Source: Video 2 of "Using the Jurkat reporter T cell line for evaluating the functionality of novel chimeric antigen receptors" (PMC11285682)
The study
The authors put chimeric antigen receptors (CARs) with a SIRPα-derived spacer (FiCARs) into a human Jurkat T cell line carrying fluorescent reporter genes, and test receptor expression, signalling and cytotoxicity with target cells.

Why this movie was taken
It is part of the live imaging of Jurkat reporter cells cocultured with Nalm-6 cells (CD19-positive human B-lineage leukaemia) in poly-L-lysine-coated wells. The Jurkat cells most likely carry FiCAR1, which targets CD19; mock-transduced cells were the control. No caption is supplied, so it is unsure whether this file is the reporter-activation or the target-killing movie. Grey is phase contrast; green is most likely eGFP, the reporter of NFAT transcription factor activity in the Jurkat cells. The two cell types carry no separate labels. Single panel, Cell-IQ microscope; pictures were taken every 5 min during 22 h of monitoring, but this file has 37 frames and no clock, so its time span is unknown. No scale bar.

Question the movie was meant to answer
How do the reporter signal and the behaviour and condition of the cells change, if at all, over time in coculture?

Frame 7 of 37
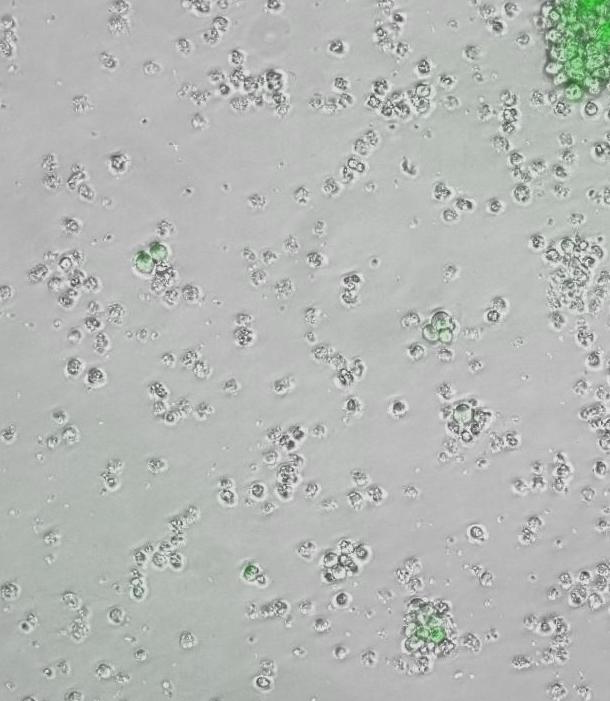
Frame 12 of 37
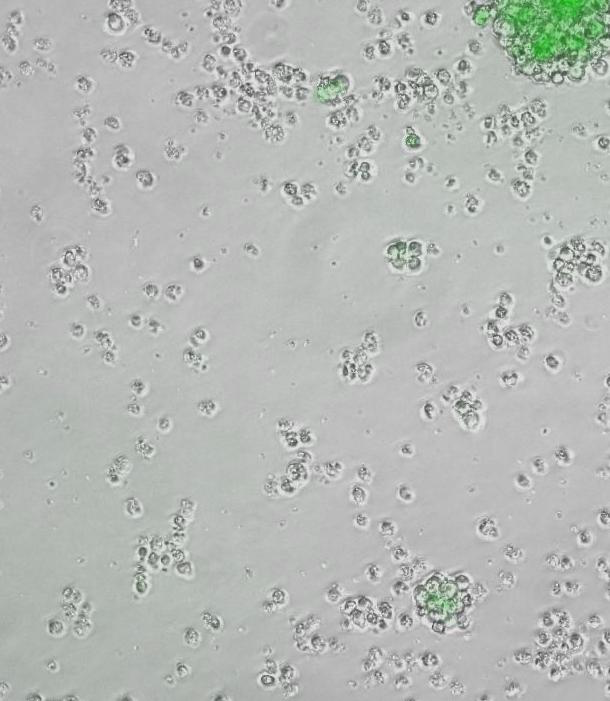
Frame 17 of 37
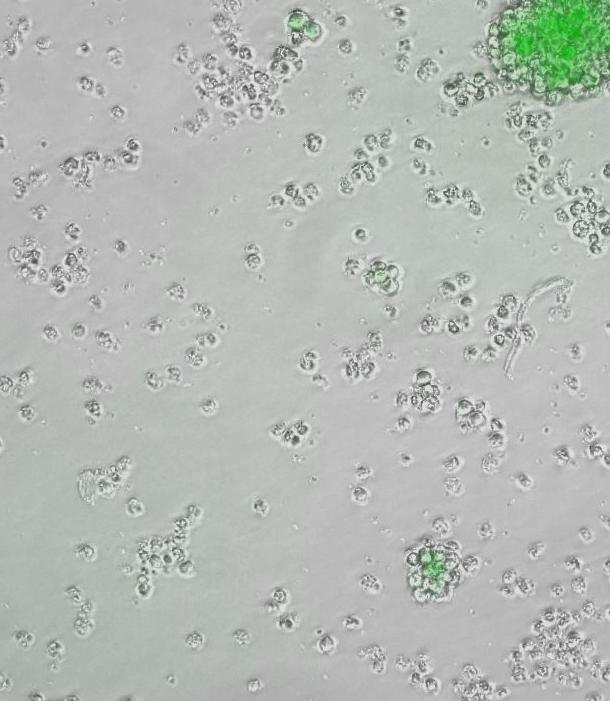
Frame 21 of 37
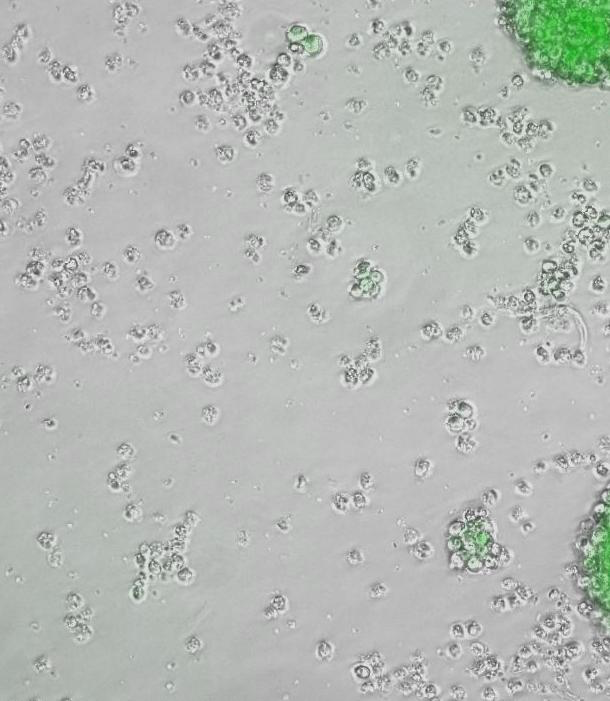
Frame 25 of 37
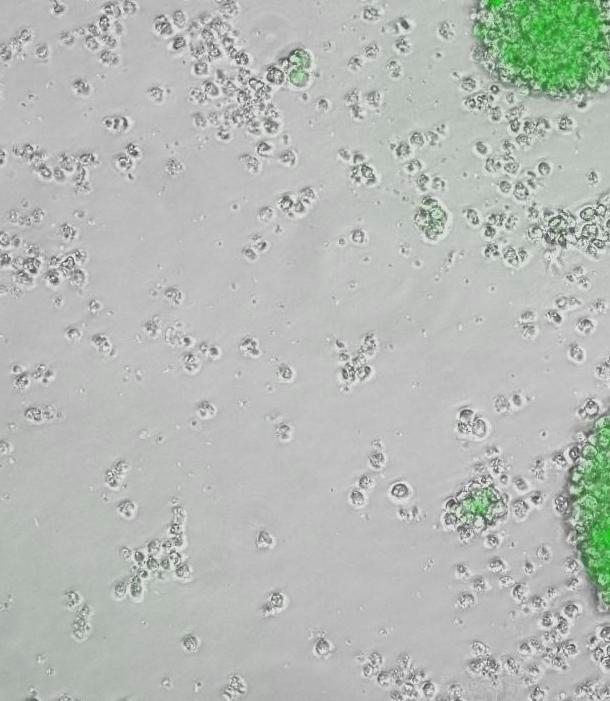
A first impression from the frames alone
Reporter content rises in the small aggregate while the isolated positive pair stays level. Seen: the earlier notes measured total eGFP in the small aggregate about a quarter above its frame 4-9 level by frames 15-19, about half by 27-33, and roughly 60% by the end. The positive pair stayed level in the same images, so a global exposure change is unlikely. Only one probable capture of a positive cell, near frame 34, is visible, and most of the rise came before it. Established: NFAT-driven eGFP accumulates slowly and persists. Inference: Jurkat cells packed in a larger group may keep receiving CAR or costimulatory signals, so NFAT output may depend on group size or on retained targets. Unseen recruitment, cells turning into focus and haze from the approaching large aggregate remain rivals.

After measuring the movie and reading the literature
One cell clump gets greener, three objects don't
One of four followed green objects, a small clump of reporter T cells with other cells, gained about 73% in green signal while a pair, a small group and (for seven frames) a large clump stayed level; whether its cells signalled more or it simply came to hold more green cells cannot be told.

The deciding test, a count of green cells inside the aggregate over time, could not be made: cells overlap and the colour is smeared by compression. Group size was never varied, and the other movie cannot be used. The cause therefore stays open.

What is seen is solid but small in number: 1 of 4 followed objects in one movie. The small aggregate's background-corrected green rises 25% by frames 15-19, is level to frame 26, then reaches 51% in frames 27-33 and 72% in frames 34-37, with little dependence on aperture. The pair and a second small group show no trend, and the large aggregate, followed only over frames 31-37, is level. Exposure changes are thus unlikely. The large neighbour's glow fades within about 20 pixels, and the first quarter of the rise came before it entered, although the display hides very dim haze.

What kind of rise is it? If the cells present early had all become brighter, threshold-free lit area would not change; it grew 46%, with weighted intensity up 19%. So the rise is mostly spread, with perhaps a third brightening. The spread fits additional positive cells: late activation, division, or arrivals such as the dim cell beside the aggregate at frame 33, not seen separately at 34. It also fits loosening or rotation of the group. Several measurements go against the extra-cell account. The brightest pixels gained 31%, green per body area gained 23%, the jump at frame 34 is about twice the signal of the candidate cell, and no other free positive cell was found near the aggregate after frame 2. No division was observed.

Stronger signalling in a larger group remains possible but unsupported. The large aggregate did not rise in its seven frames, though thickness or a plateau could hide a gain, and the pair is not contact-free. Cells activated later and still filling with stable eGFP would look the same.

The source paper plots a field-wide eGFP rise over 22 h with FiCAR1 and none with mock cells, without following aggregates. A related reporter line also builds up slowly to 24 h; T cells can add separated calcium signals; and clustered T cells from tumours are enriched for reactivity. What is left as new is one unevenly rising aggregate, best regarded as local heterogeneity of a known slow response until cells are counted in depth at controlled group sizes.

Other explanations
1. More NFAT output per cell because of group size or retained targets, about 15%. For: 1 of 1 small aggregate rises and 2 of 2 smaller groups do not; brightest pixels +31%, weighted intensity +19%, net per body area +23%. Against: brightness accounts for about a third of the rise and mostly before frame 19; large aggregate A is flat over frames 31-37, though it may be thick, at plateau or exchanging cells; the pair touches other cells. Group size, targets and current NFAT activity were not varied or measured.
2. Simple uneven accumulation: existing cells of this aggregate were activated later than the pair and were still filling with stable eGFP, about 15%. For: slow build-up is known; early brightening. Against: spread exceeds pure brightening. Cannot be separated from 1 here.
3. Geometry and focus (rotation, loosening, buried cells showing, clipped dim cells crossing the display floor), about 13%. For: large frame-to-frame swings, shape change, growth of effective area. Against: phase-texture sharpness steady from about frame 12 while signal goes on rising; wide-field light should be largely conserved.
4. Haze from aggregate B, about 4%: B's left-side profile is 0.03-0.25 units beyond about 20 px from its edge; the first +25% precedes B's entry at frame 18; the aggregate rim is not consistently brighter on B's side. The display floor prevents complete exclusion.
5. Global exposure or display change, about 3%: against it, 3 of 3 comparators level.

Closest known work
Nearest: PMC11285682 (source; opened): same cells, field-wide eGFP rises over 22 h. New here: only that 1 of 4 followed objects in one movie rises while 3 are level.
PMC5915142 (opened in passages): Jurkat 76 triple reporter, reporter-positive share maximal at 24 h of 8, 12, 24 and 48 h. Same: slow build-up. Differs: TCR, flow cytometry, no aggregates.
PMC9942117 (opened in passages): T cell line adds calcium signals hours apart into NFAT activity. Differs: optogenetic, lacZ, no clusters.
PMC12779571 (opened in passages): T cells in clusters with tumour cells or APCs have stronger tumour-reactivity signatures, and after expansion kill more. Same: activity associated with mixed clusters. Differs: sorted clinical samples, largely selection of reactive cells, no reporter followed in time.
PMC6143661 (search listing only): activated T cells aggregate by LFA-1/ICAM-1; no NFAT reporter.

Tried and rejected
Thresholded lit area against mean brightness was my first argument for more cells; the simulation shows thresholding turns uniform brightening into x1.60 area, so it was replaced by threshold-free measures. Threshold segmentation overstated the rise; fixed apertures were used. The first body mask merged with neighbours and was discarded; the stricter one is still noisy. Step and linear fits do not decide. Haze, global exposure, aperture size and repeated frames do not account for the rise. Counting positive cells was not possible. Video1 could not serve as test. Eight literature searches found no report of reporter output against aggregate size; not proof of absence.

